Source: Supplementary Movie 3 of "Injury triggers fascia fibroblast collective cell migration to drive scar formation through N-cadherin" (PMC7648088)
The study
The authors film fibroblasts of the subcutaneous fascia, the layer beneath the skin, in wounds of living mice and in cultured full-thickness mouse skin-fascia explants, and test what controls their behaviour after injury.

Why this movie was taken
It shows a chimeric explant made from newborn mouse back skin. A 4-mm disc was taken from an En1Cre;R26mTmG mouse, its 2-mm centre was removed, and a 2-mm disc from a Cre-negative littermate was put in its place. Green is membrane GFP in fibroblasts of the Engrailed-1 lineage (EPFs), which come only from the outer tissue. Red is membrane tdTomato in cells without Cre recombination: every cell of the inner disc, and the non-lineage cells of the outer tissue. It is a single-panel 3D rendering of multiphoton stacks, with a box and grid drawn by the software. The printed clock runs from 0:00:00 to 16:02:45 (h:min:s). Scale bar 50 µm.

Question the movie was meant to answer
What do the green-labelled fibroblasts of the outer tissue do over time at the border with the red-only inner tissue, and do they behave singly or together?

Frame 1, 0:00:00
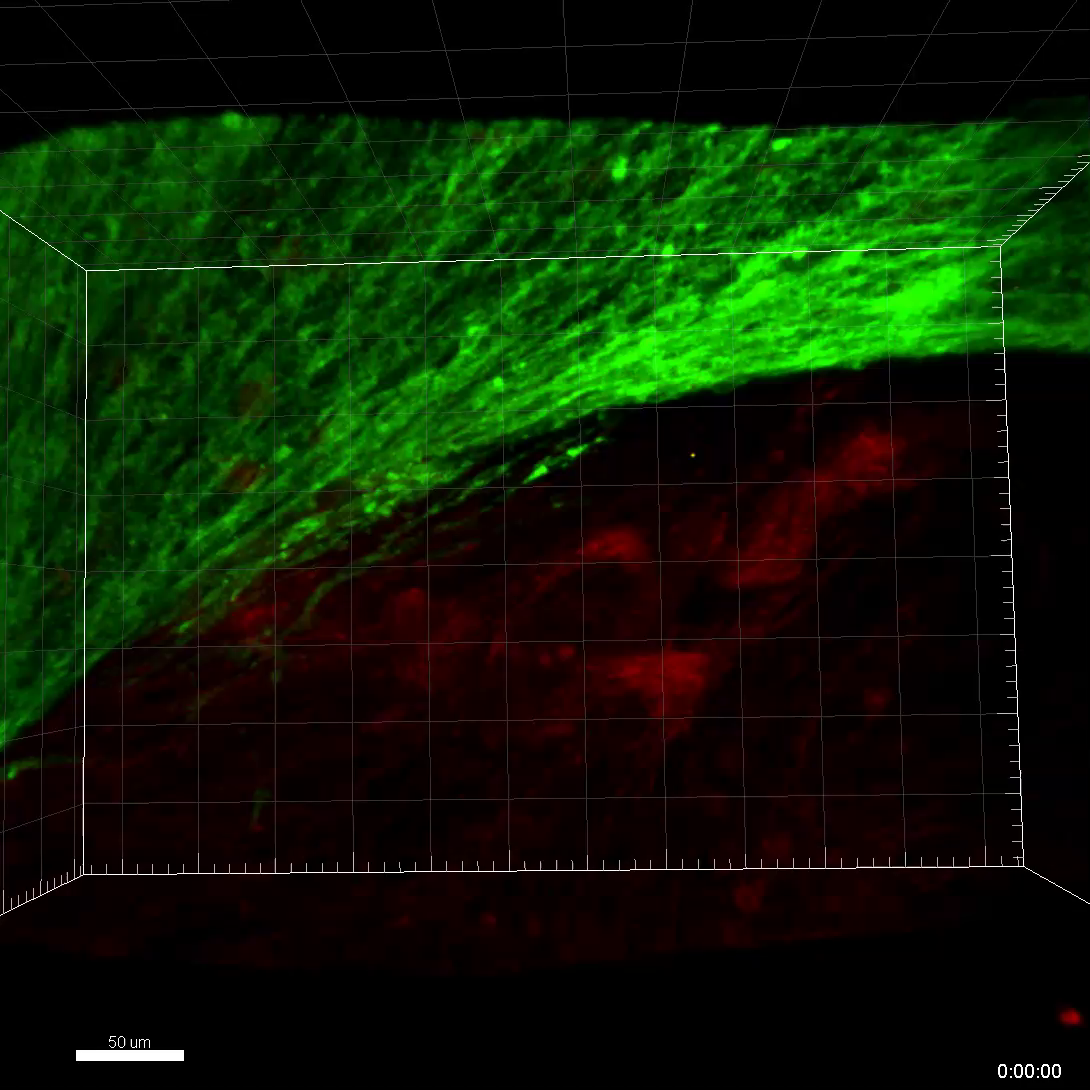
Fascia is a loose, gel-like sheet of matrix beneath the skin, populated by fibroblasts that lay down and pull on collagen. In mouse back skin, much of the scar is known to come from the Engrailed-1 lineage (EPFs), which carry membrane GFP here. Because Cre-negative tissue replaces the centre, any GFP-positive membrane beyond the border must have come from the outer ring. The chimera therefore asks whether EPFs cross a cut edge and, if so, as scattered individuals or as a connected group. The matrix carries no label, so forces on it can only be inferred.

At the start of the clock, the EPFs form a dense, nearly continuous population ending at a sharp border. Many are elongated, and beside the border they lie largely parallel to it rather than pointing into the inner disc. GFP is strongest along part of this rim, probably because cells are crowded or the cut edge is thickened or folded. The tdTomato-positive inner tissue looks sparse, and an unlabelled gap separates it from part of the rim, while elsewhere the two tissues meet. A few thin EPF strands already lie beyond the main front; one frame cannot distinguish early migration from tissue displaced during assembly.

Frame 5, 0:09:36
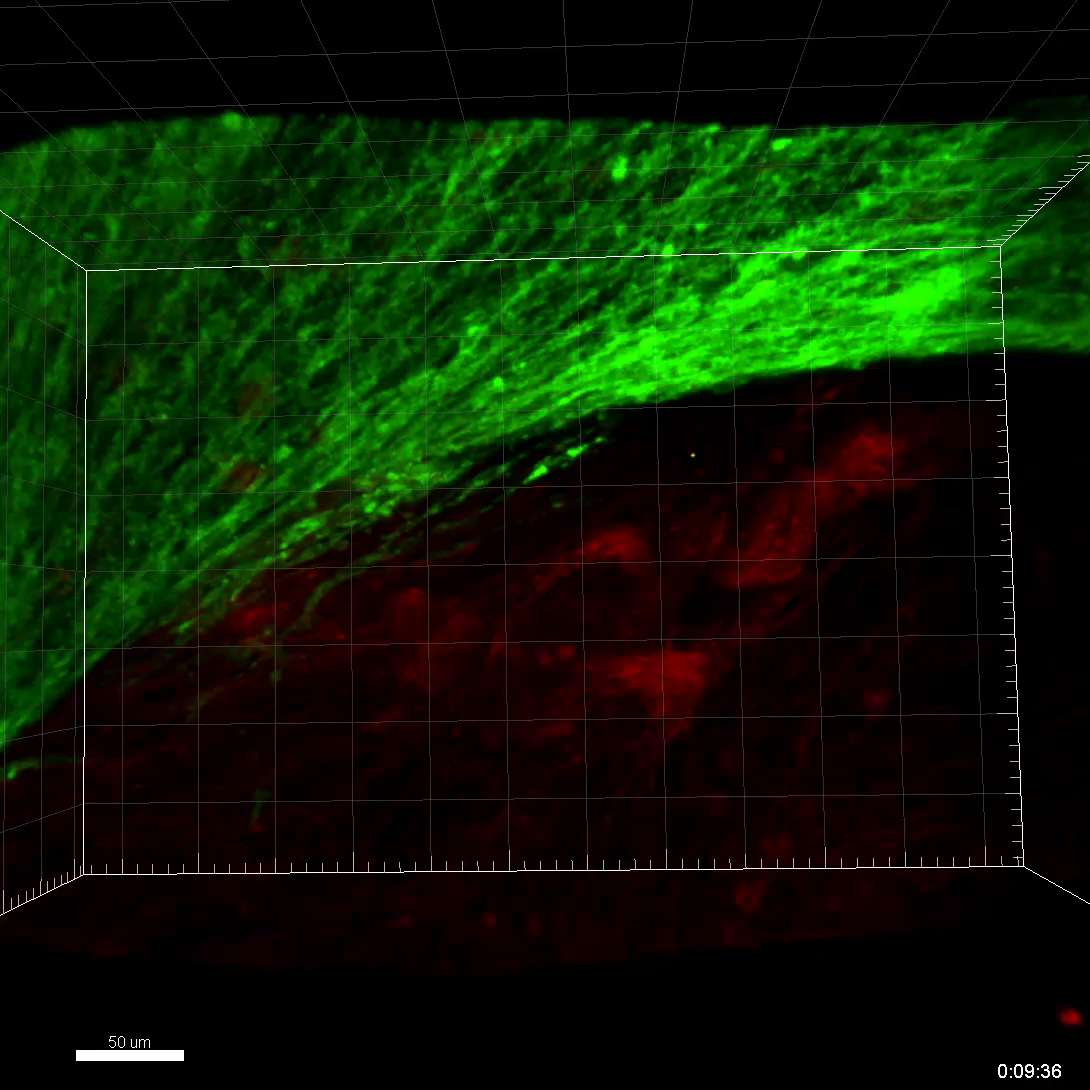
What the EPFs are doing over these ten minutes cannot be read, because the movie repeats the opening image volume while its clock runs. The border, the fibres of cells along it and the strands beyond it coincide exactly, so this is one observation shown twice. The stillness is not evidence that the cells are inactive: they could be crawling, remodelling adhesions or building tension unseen. Even a migrating fibroblast would probably advance only a few micrometres in this time.

Nor does the interval test elastic recoil of the cut tissue. Fascia is gelatinous and highly deformable in other work (PMC8396603), so some relaxation after cutting and assembly is likely, but whether it has finished cannot be judged until a new volume appears. The strands beyond the front may still be early migrants or cells displaced during assembly.

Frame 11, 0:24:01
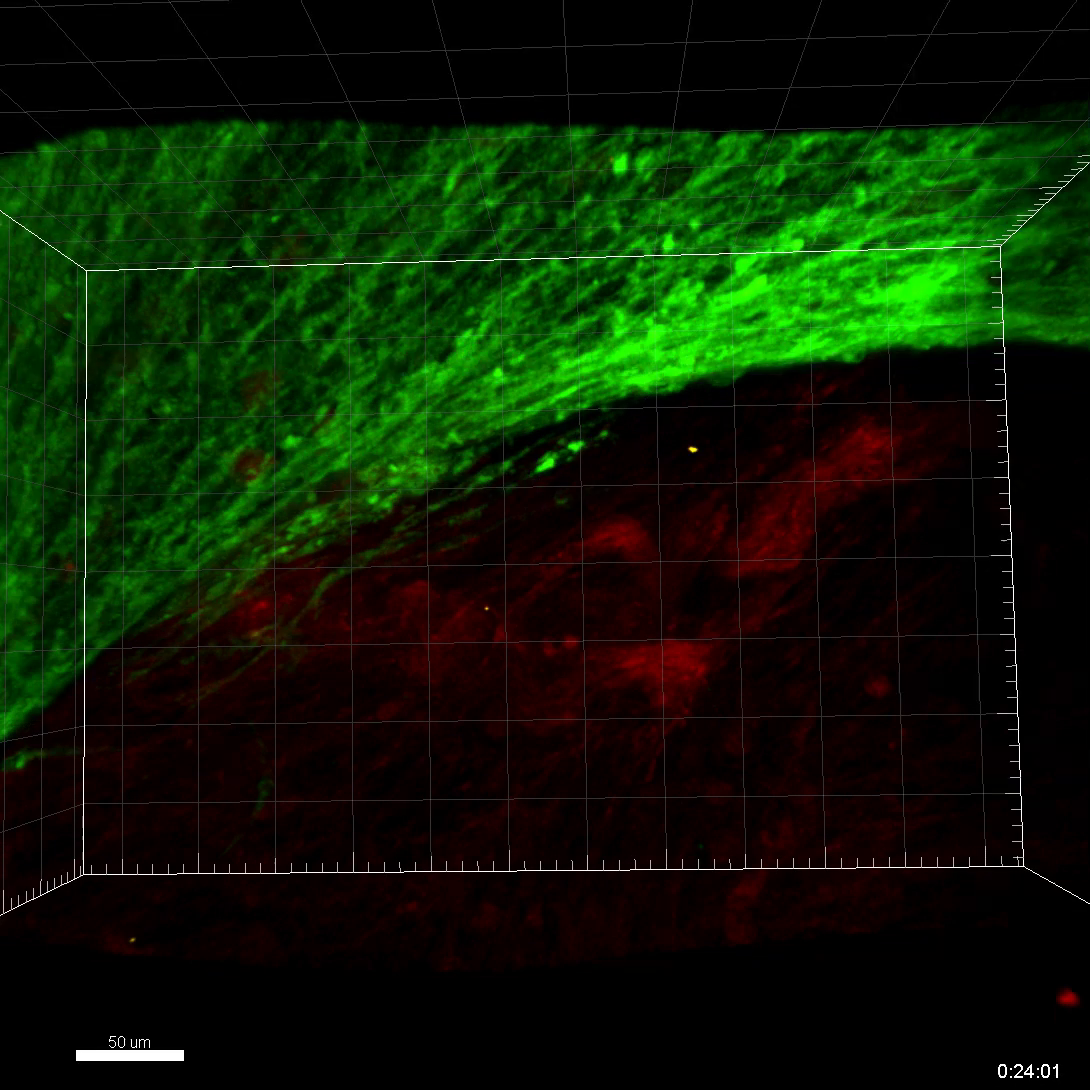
The EPFs have not begun a resolvable advance into the inner disc in the 24 minutes since the start; this is the first new view of them. Their dense front keeps its shape, the gap beside the thick rim stays open, and no new GFP-positive cells appear beyond the border. Instead both tissues have shifted together toward the outer ring, the rim by about 4 µm and tdTomato-positive structures of the inner disc by about 4–6 µm. Because unlabelled-lineage tissue travels with the rim, this is better explained by the soft explant settling or relaxing, or by focal drift, than by fibroblasts crawling.

The brightest EPFs just beyond the front look a little shorter and blunter, but stay side by side. They may be retracting processes, as fibroblasts do when they reorganise their adhesions, although a change in the depth sampled could look the same. Later EPF movement should therefore be judged relative to the tdTomato-positive tissue. Finer texture in the inner disc is not a cellular change, since the opening images were coarsely compressed.

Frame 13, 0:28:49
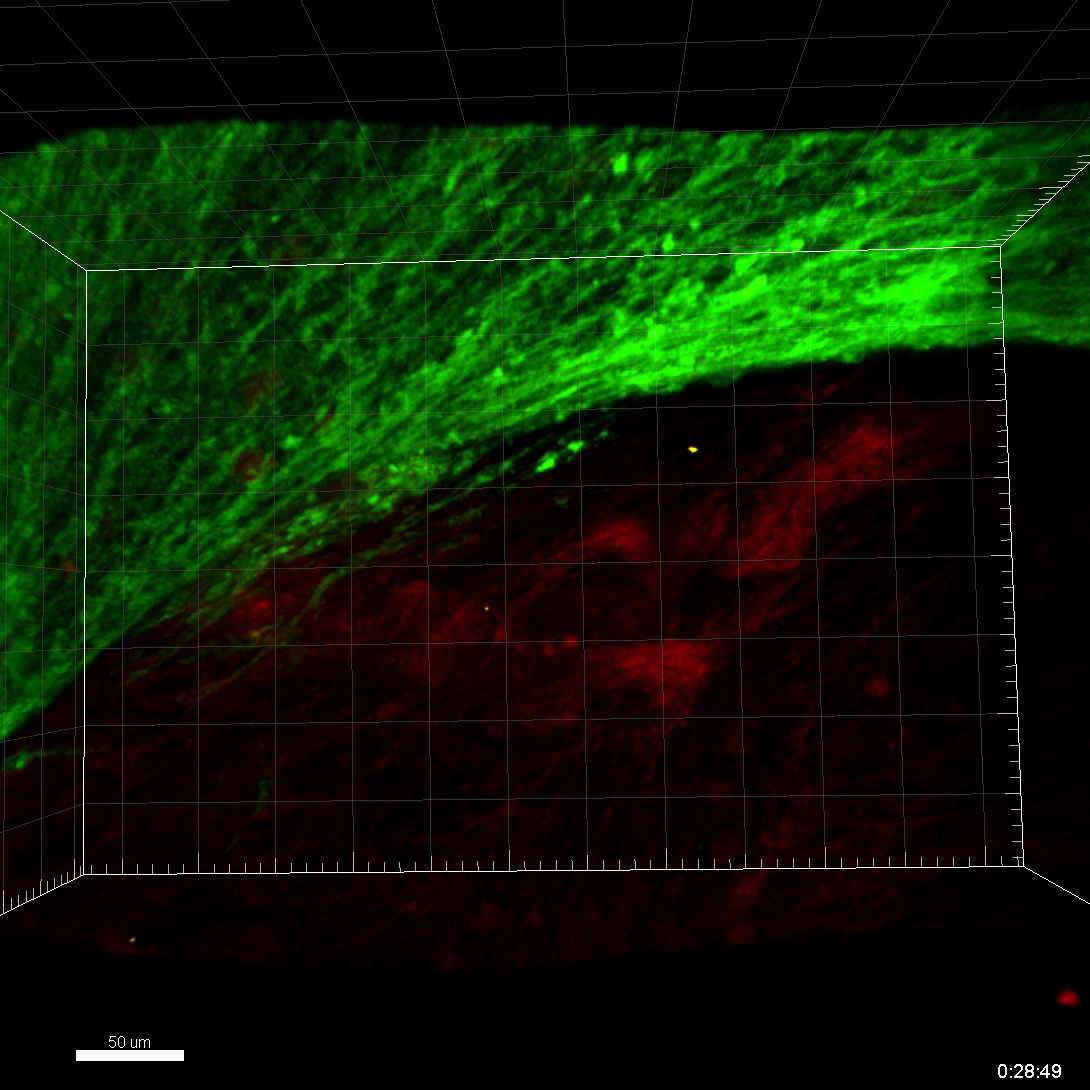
These five minutes add no new view of the EPFs: the movie shows the 0:24 volume again, so the front, the gap beside its thick rim and the strands in the inner disc coincide exactly. Whether the joint shift of the two tissues is continuing or has stopped cannot be told, and slow contraction by fibroblasts is neither supported nor excluded.

The bright EPFs just beyond the front keep their blunter outlines for the same reason. Their change in shape since the start may still be retraction or an effect of depth. The cells may be remodelling adhesions or building tension, but nothing yet shows whether they will move singly or together.

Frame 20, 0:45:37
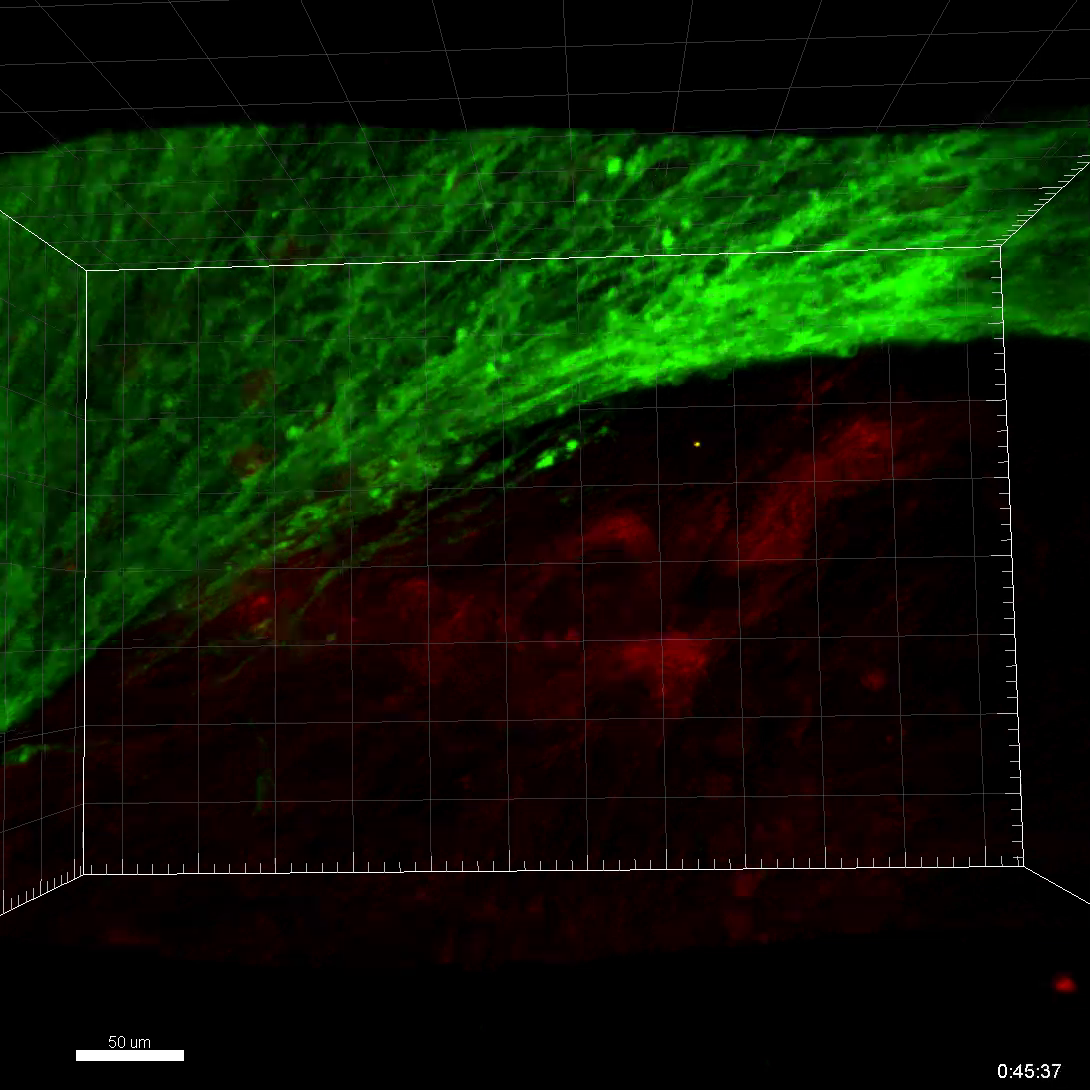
The EPFs still make no resolvable inward advance. The dense front keeps its curve, the gap beside its thick rim remains open, and the two bright cells just beyond it stay side by side. In this new view, about 22 minutes after the last, both tissues have moved together a further 2–4 µm toward the outer ring, the rim by about 3 µm and partly along the border. The direction is the same as before and the step is no larger. Continued settling or relaxation of the explant fits this, as does tilt or focal drift; the first weak contraction of the matrix is possible, but without labelled matrix I cannot separate them.

Behind the rim, dark spaces between EPF strands look more obvious, like a coarser mesh. The inner tissue loses fine detail too, because this image is more heavily compressed, so the mesh is no evidence that cells are bundling or pulling apart. Collective migration is still not demonstrated.

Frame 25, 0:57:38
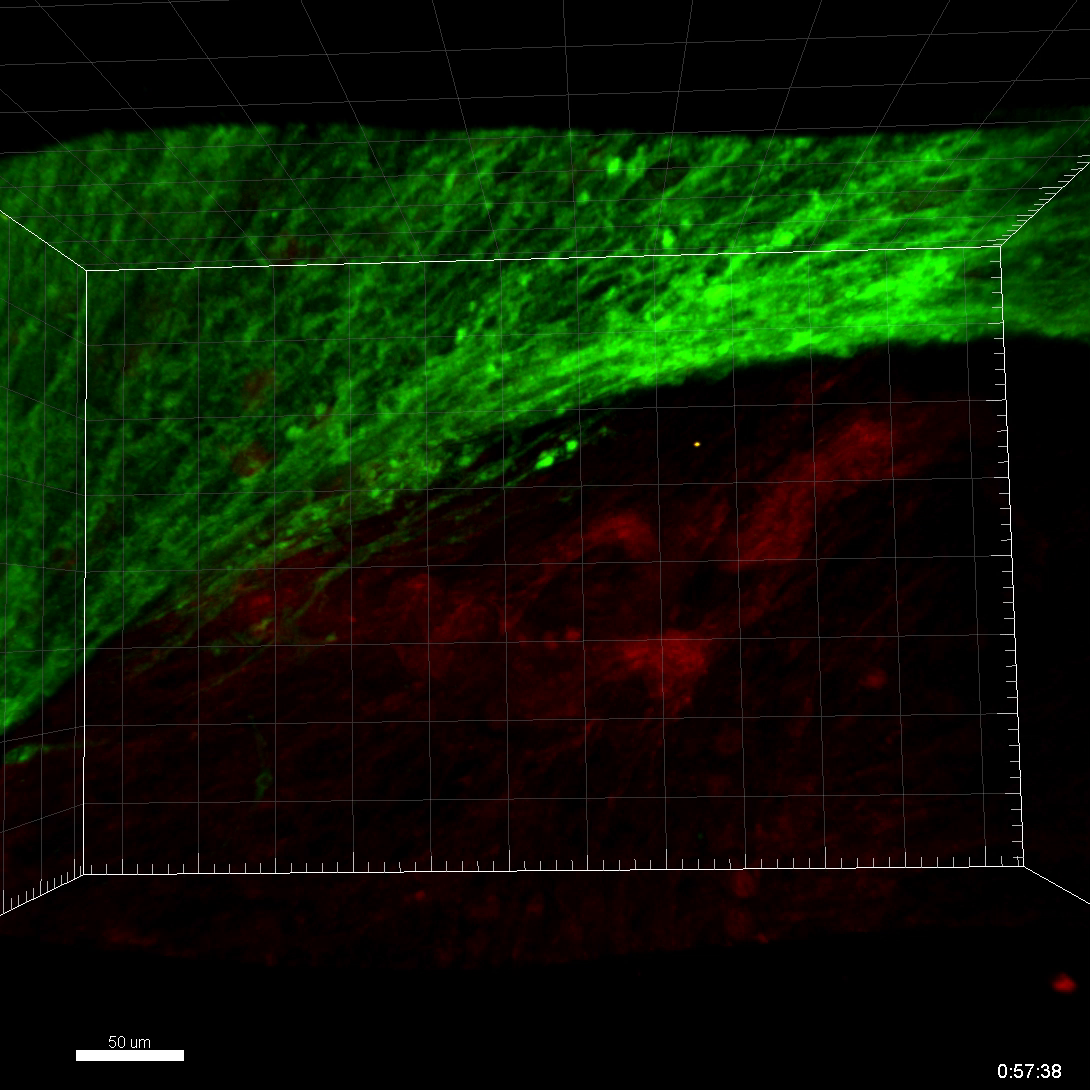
The EPFs' behaviour over these twelve minutes is not recorded, because the movie repeats the 0:45 volume. The front, the gap beside the thick rim, the two bright cells beyond it and the tdTomato-positive structures coincide exactly; this is not a pause in the joint shift, and it neither supports nor weakens a steady pull by fibroblasts on the matrix.

Fine EPF strands and faint tdTomato-positive detail do look sharper, but only because the same volume is less compressed here. The coarse mesh at 0:45 was therefore an image effect, and the EPFs behind the rim need not have bundled and spread again. Nearly an hour in, these fibroblasts may be polarising or remodelling adhesions before moving, but that is a guess; neither single-cell nor group invasion has become visible.

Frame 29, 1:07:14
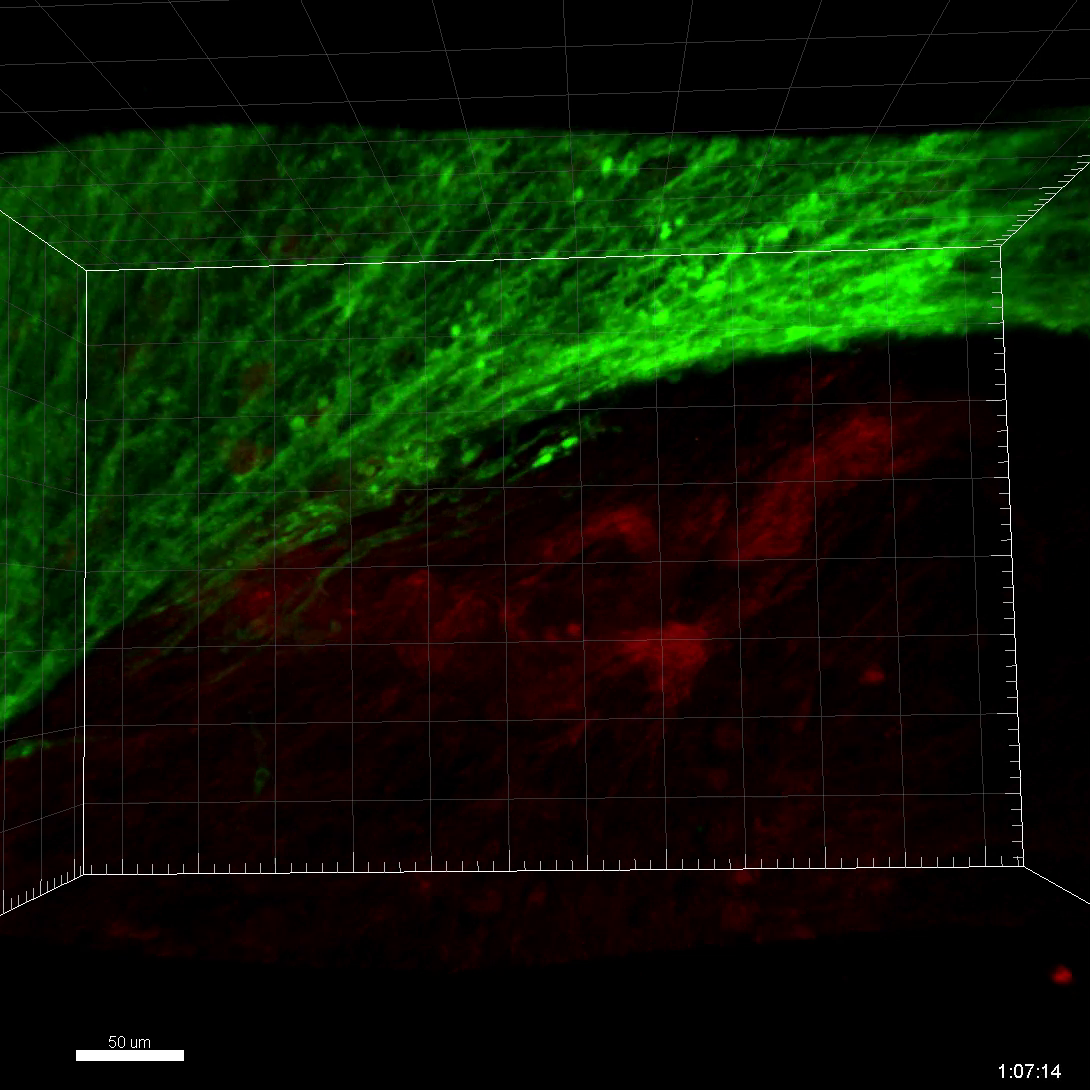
The EPFs still do not invade. Instead both tissues have shifted together again, by roughly 2 to 5 µm toward the outer ring, the opposite of an inward advance. The rim and the tdTomato-positive structures facing it move most where the gap is open, while the two bright cells ahead of the front move less and stay side by side. Since the start, rim and inner tissue have each travelled about 8–13 µm in this direction, in steps that are growing slightly smaller. Because unlabelled-lineage and EPF tissue travel together, the explant is probably settling or tilting. Slow matrix contraction behind the rim could contribute, but the gap does not clearly widen, as it should if the EPFs were pulling away from the inner disc on their own.

Behind the rim, the coarser look of the EPF strands again belongs to a more compressed image and is not evidence of bundling. The isolated GFP-positive cell deeper in the inner disc keeps its place, so it gives no sign of single-cell migration.

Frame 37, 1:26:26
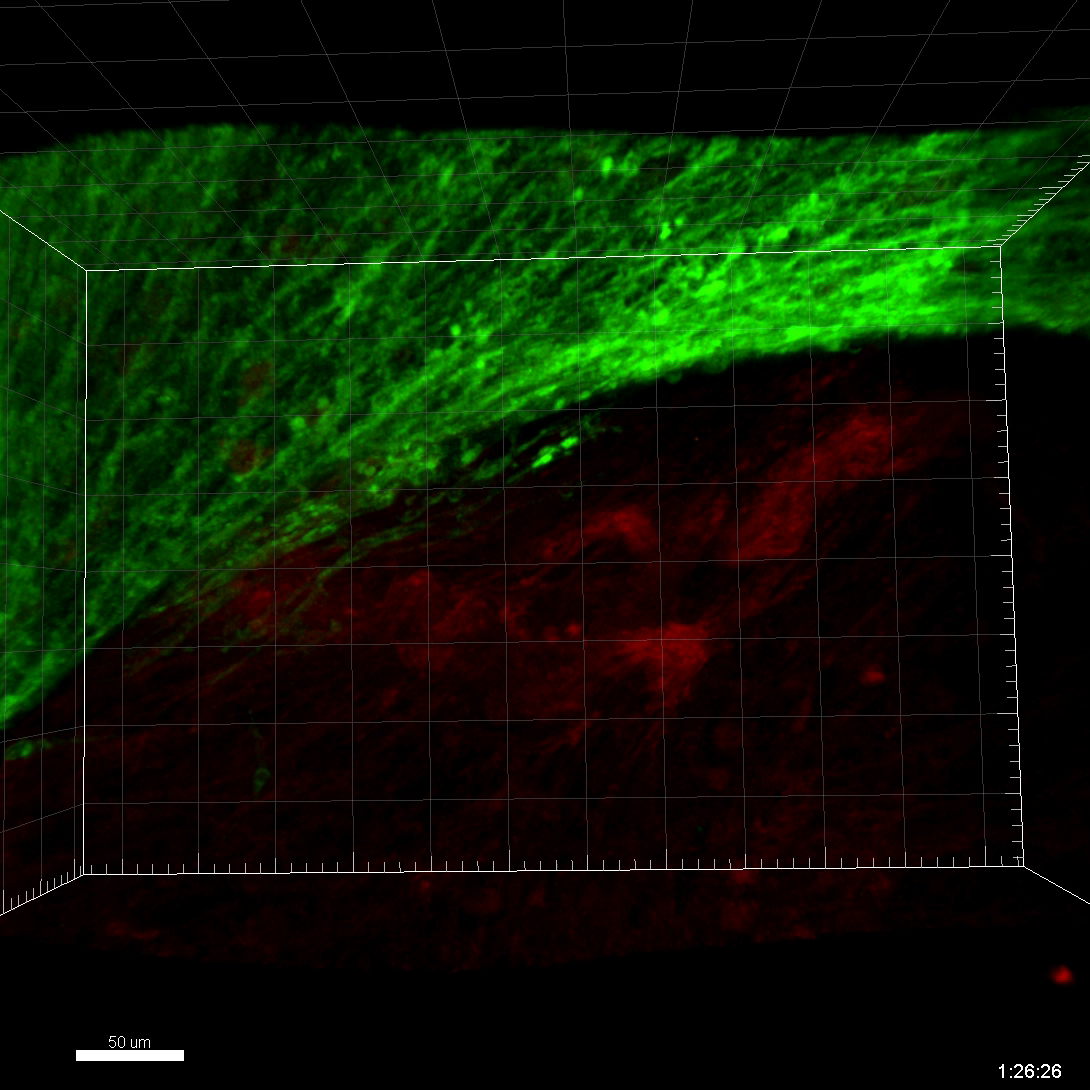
The EPFs cannot be followed over these nineteen minutes, because the movie goes on showing the 1:07 volume. The dense front, the gap, the two bright cells ahead, the isolated GFP-positive cell deeper in the disc and the tdTomato-positive structures therefore coincide, without telling us whether the joint shift has stopped. Sustained contraction by fibroblasts and slow passive settling both remain possible.

A few small rounded bulges along the free edge of the rim are clearer, because the same volume is now better resolved. They could be rounded cells or membrane blebs at the cut edge; none extends into the gap, and they are not evidence of leading processes. At the last real observation, 1:07, the EPFs were crowded and aligned along the border, with neither single-cell nor group invasion. Whether they are preparing to move remains a guess.

